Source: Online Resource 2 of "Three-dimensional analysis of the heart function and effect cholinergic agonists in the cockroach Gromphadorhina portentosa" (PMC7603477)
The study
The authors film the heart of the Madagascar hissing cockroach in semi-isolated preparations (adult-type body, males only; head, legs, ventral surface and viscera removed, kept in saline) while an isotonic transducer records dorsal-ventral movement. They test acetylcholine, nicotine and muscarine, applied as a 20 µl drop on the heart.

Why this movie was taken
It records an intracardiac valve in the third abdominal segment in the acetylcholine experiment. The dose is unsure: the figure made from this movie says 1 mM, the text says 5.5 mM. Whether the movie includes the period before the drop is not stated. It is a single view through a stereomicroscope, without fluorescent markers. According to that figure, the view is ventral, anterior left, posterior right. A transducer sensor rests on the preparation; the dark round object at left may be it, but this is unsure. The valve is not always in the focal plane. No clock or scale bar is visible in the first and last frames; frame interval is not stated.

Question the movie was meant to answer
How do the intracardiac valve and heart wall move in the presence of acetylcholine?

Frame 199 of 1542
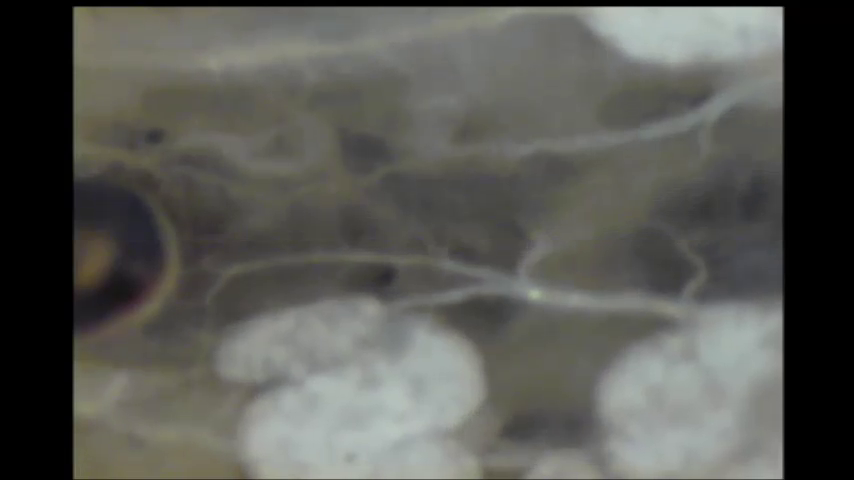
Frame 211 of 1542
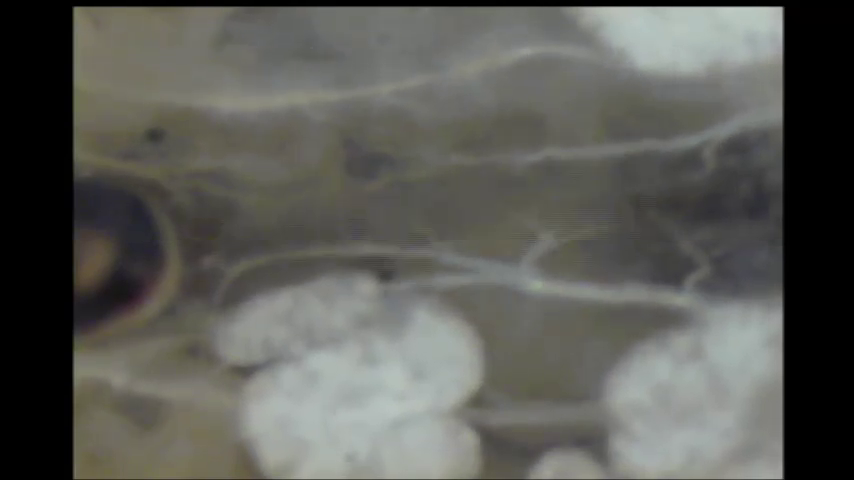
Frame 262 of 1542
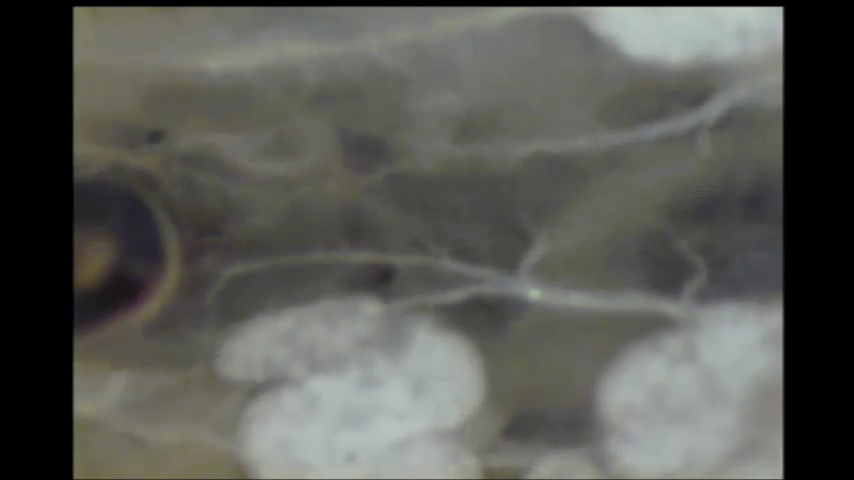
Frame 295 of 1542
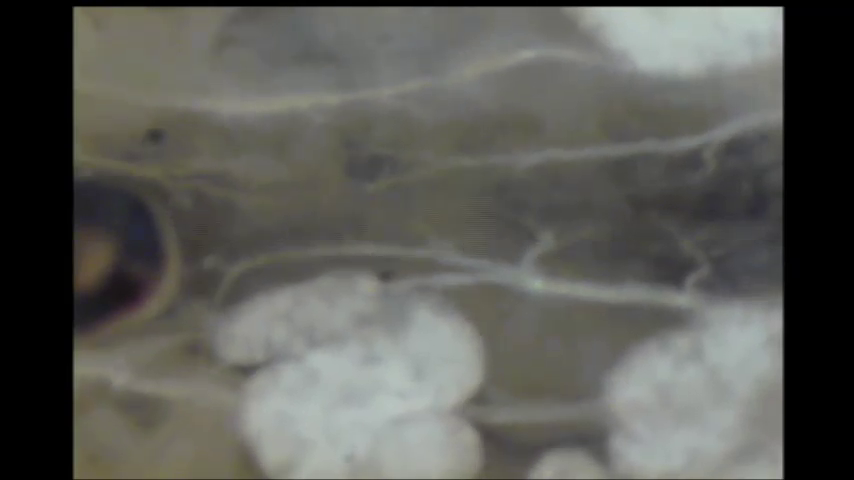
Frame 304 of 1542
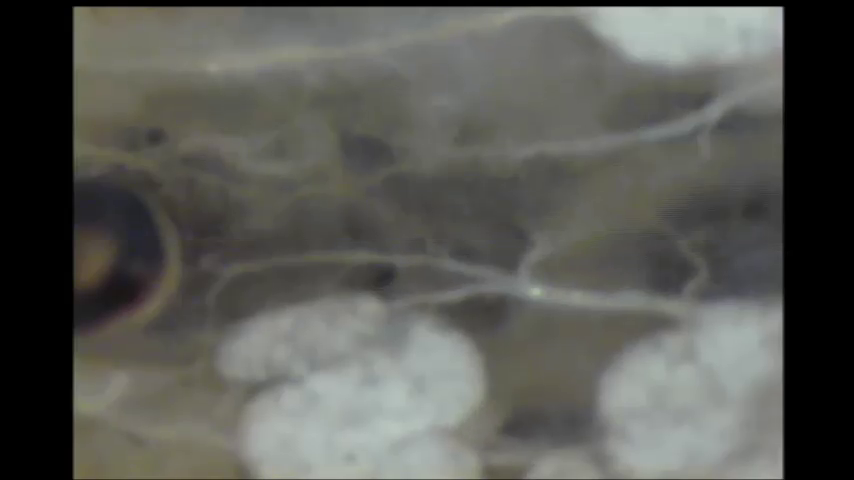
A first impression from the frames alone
The leaflet flicks backward before visible refilling, then turns forward as the chamber fills. In the control the leaflet reappears as a fast, streaked patch while the flanking tracheae are still close (232, 273, 297). It then points posteriorly as the wall opens (235, 301, 505) and turns forward during filling (505-514). The order persists in acetylcholine: streaked between close-set tracheae at 1084, 1333 and 1522, a posterior sheet at 847 and 1351. A simple check valve should stop across the lumen and hold until the next systole. This flap overshoots toward the rear and drifts forward while the chamber is wide. Inference: brief reflux or elastic recoil starts the return, and inflow from the segment behind or from nearby ostia turns the flap. If so, it may let blood through during much of diastole, or belong to an ostial lip instead of a sealing intracardiac valve.

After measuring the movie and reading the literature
Cockroach heart valve swings back, then forward
In one cockroach heart, a thin flap snaps toward the tail at about the moment the heart is narrowest and swings toward the head as it widens, a cycle the authors had already described.

The first reader saw a pale flap in the heart of a hissing cockroach flick toward the tail, then turn toward the head, and asked whether this betrays reflux and a leaky valve. That last part cannot be tested here: no tracer passes this valve, and there is one projected view.

The movement is real. I tracked the spacing of the two tracheae beside the heart as lumen width and folded the kept frames by beat phase. A pale sheet, joined near a small branch of the near trachea, points posteriorly at the narrowest phase, sweeps across as the heart widens, and leaves toward the head. Separating the interlaced rows of streaked frames shows two flap positions per frame. Field order could not be set on the tracheae; set on the visible forward sweep, it makes the streaks at 256, 1084, 1333 and 1348 run backward. Field direction agreed with frame-to-frame motion in 56 of 59 control and 37 of 41 acetylcholine frames.

Timing refines the claim. In 21 control crossings, the flick falls at minimum width (median +0.3 frame), and the forward crossing comes at 99% of maximum, after most of the visible widening. In 25 acetylcholine crossings, among 36 beat onsets, the flick comes 1.8 frames before the minimum and the forward crossing at 72%. Kept frames are three apart, so the shift in the flick is below the sampling step.

Other movies support this only partly. The order appears in Online Resource 1 and in the pre-nicotine part of Online Resource 4. In Online Resource 3 and after nicotine in Online Resource 4 the brightness measure did not show it, probably because lumen and flap mix.

The source paper already reports this cycle: the valve moves quickly to the posterior in systole, closes the lumen as diastole begins, and flips to the anterior, lying closest to the head at maximal volume. It calls the valve elastic, able to rotate 180 degrees and oscillating back and forth. Figures 2 and 3 show the valve (Figure 3 sits in the file named Fig5).

Reflux, inflow and leakage therefore stay unproven. The sheet seems to span near to far wall in its sweep (262, 490, 511), which fits a closed sail as well as an open door. The wall behind the valve may lead by about one frame, but from one trachea and without a clean wave; valve contraction or recoil fit equally well. An ostial lip is unlikely but not excluded.

The nearest other work opened, on Drosophila, describes valve cells that change shape. What is left is a modest phase measurement in one preparation.

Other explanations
Driving force (all untested). 1) Reflux or suction sweeps the flap back, 35%. For: flick at or just before the turning point; the far wall behind the valve leads (inward peak 0.92 at x=680, 0.97 at x=600 in control; 0.41 and 0.50 in ACh). Against: the lead is about one file frame, one trachea, and not a clean wave (ACh 0.61 at x=560 but 0.51 at x=480; control flat at 0.96-0.98 from x=480 to 600). 2) Active contraction of the valve, as the paper's stage 1 says ('contracts'), 30%: fast return; nothing separates it from recoil. 3) Elastic recoil, 20%. Remaining 15%: mixture or other.
Separate questions. 4) The flap leaks for much of diastole (the reader's inference), 15%: not shown; at 262, 490 and 511 the band seems to reach from near to far wall in projection, compatible with a closed sail, but a gap above or below the plane cannot be excluded; the paper says closure restricts flow. 5) Ostial lip instead of valve, 10%: no ostium is resolved. 6) Wall fold passing through focus, or interlace artefact, 5%: the patch translates in separated fields and across folded beats; interlacing makes the comb lines, not the motion. No focus series exists to exclude a fold outright.

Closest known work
PMC7603477 (source, opened and read): nearest, same valve and same backward-in-systole, forward-in-diastole cycle. Left as new: only a finer phase measurement in one preparation. PMC11925464 (passages read): Drosophila larval valve of two cells that round up and seal in diastole and elongate in systole, with dye tests of closure; no swinging leaflet. PMC13255750 (passages read): review that only summarises the source. PMC6121077 (abstract only): mosquito retrograde flow, a different phenomenon. Dailey and Graves 1976: cited by the source for the oscillating valve; not found in the searches, not opened.

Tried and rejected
Field-order calibration on tracheal motion failed, so direction rests on the visible forward sweep. Flap centroids in Online Resource 3 and in the nicotine part of Online Resource 4 did not show the order. Wall-lag tracking from x=720 in control jumps (phases 0.24, 0.56, 0) and at x=800 in ACh fails; not used. Centroids of control frames at phase 0.56-0.94 reflect background. My first wording 'in every measured heartbeat' was too wide and is withdrawn: 25 crossings were timed among 36 ACh onsets.

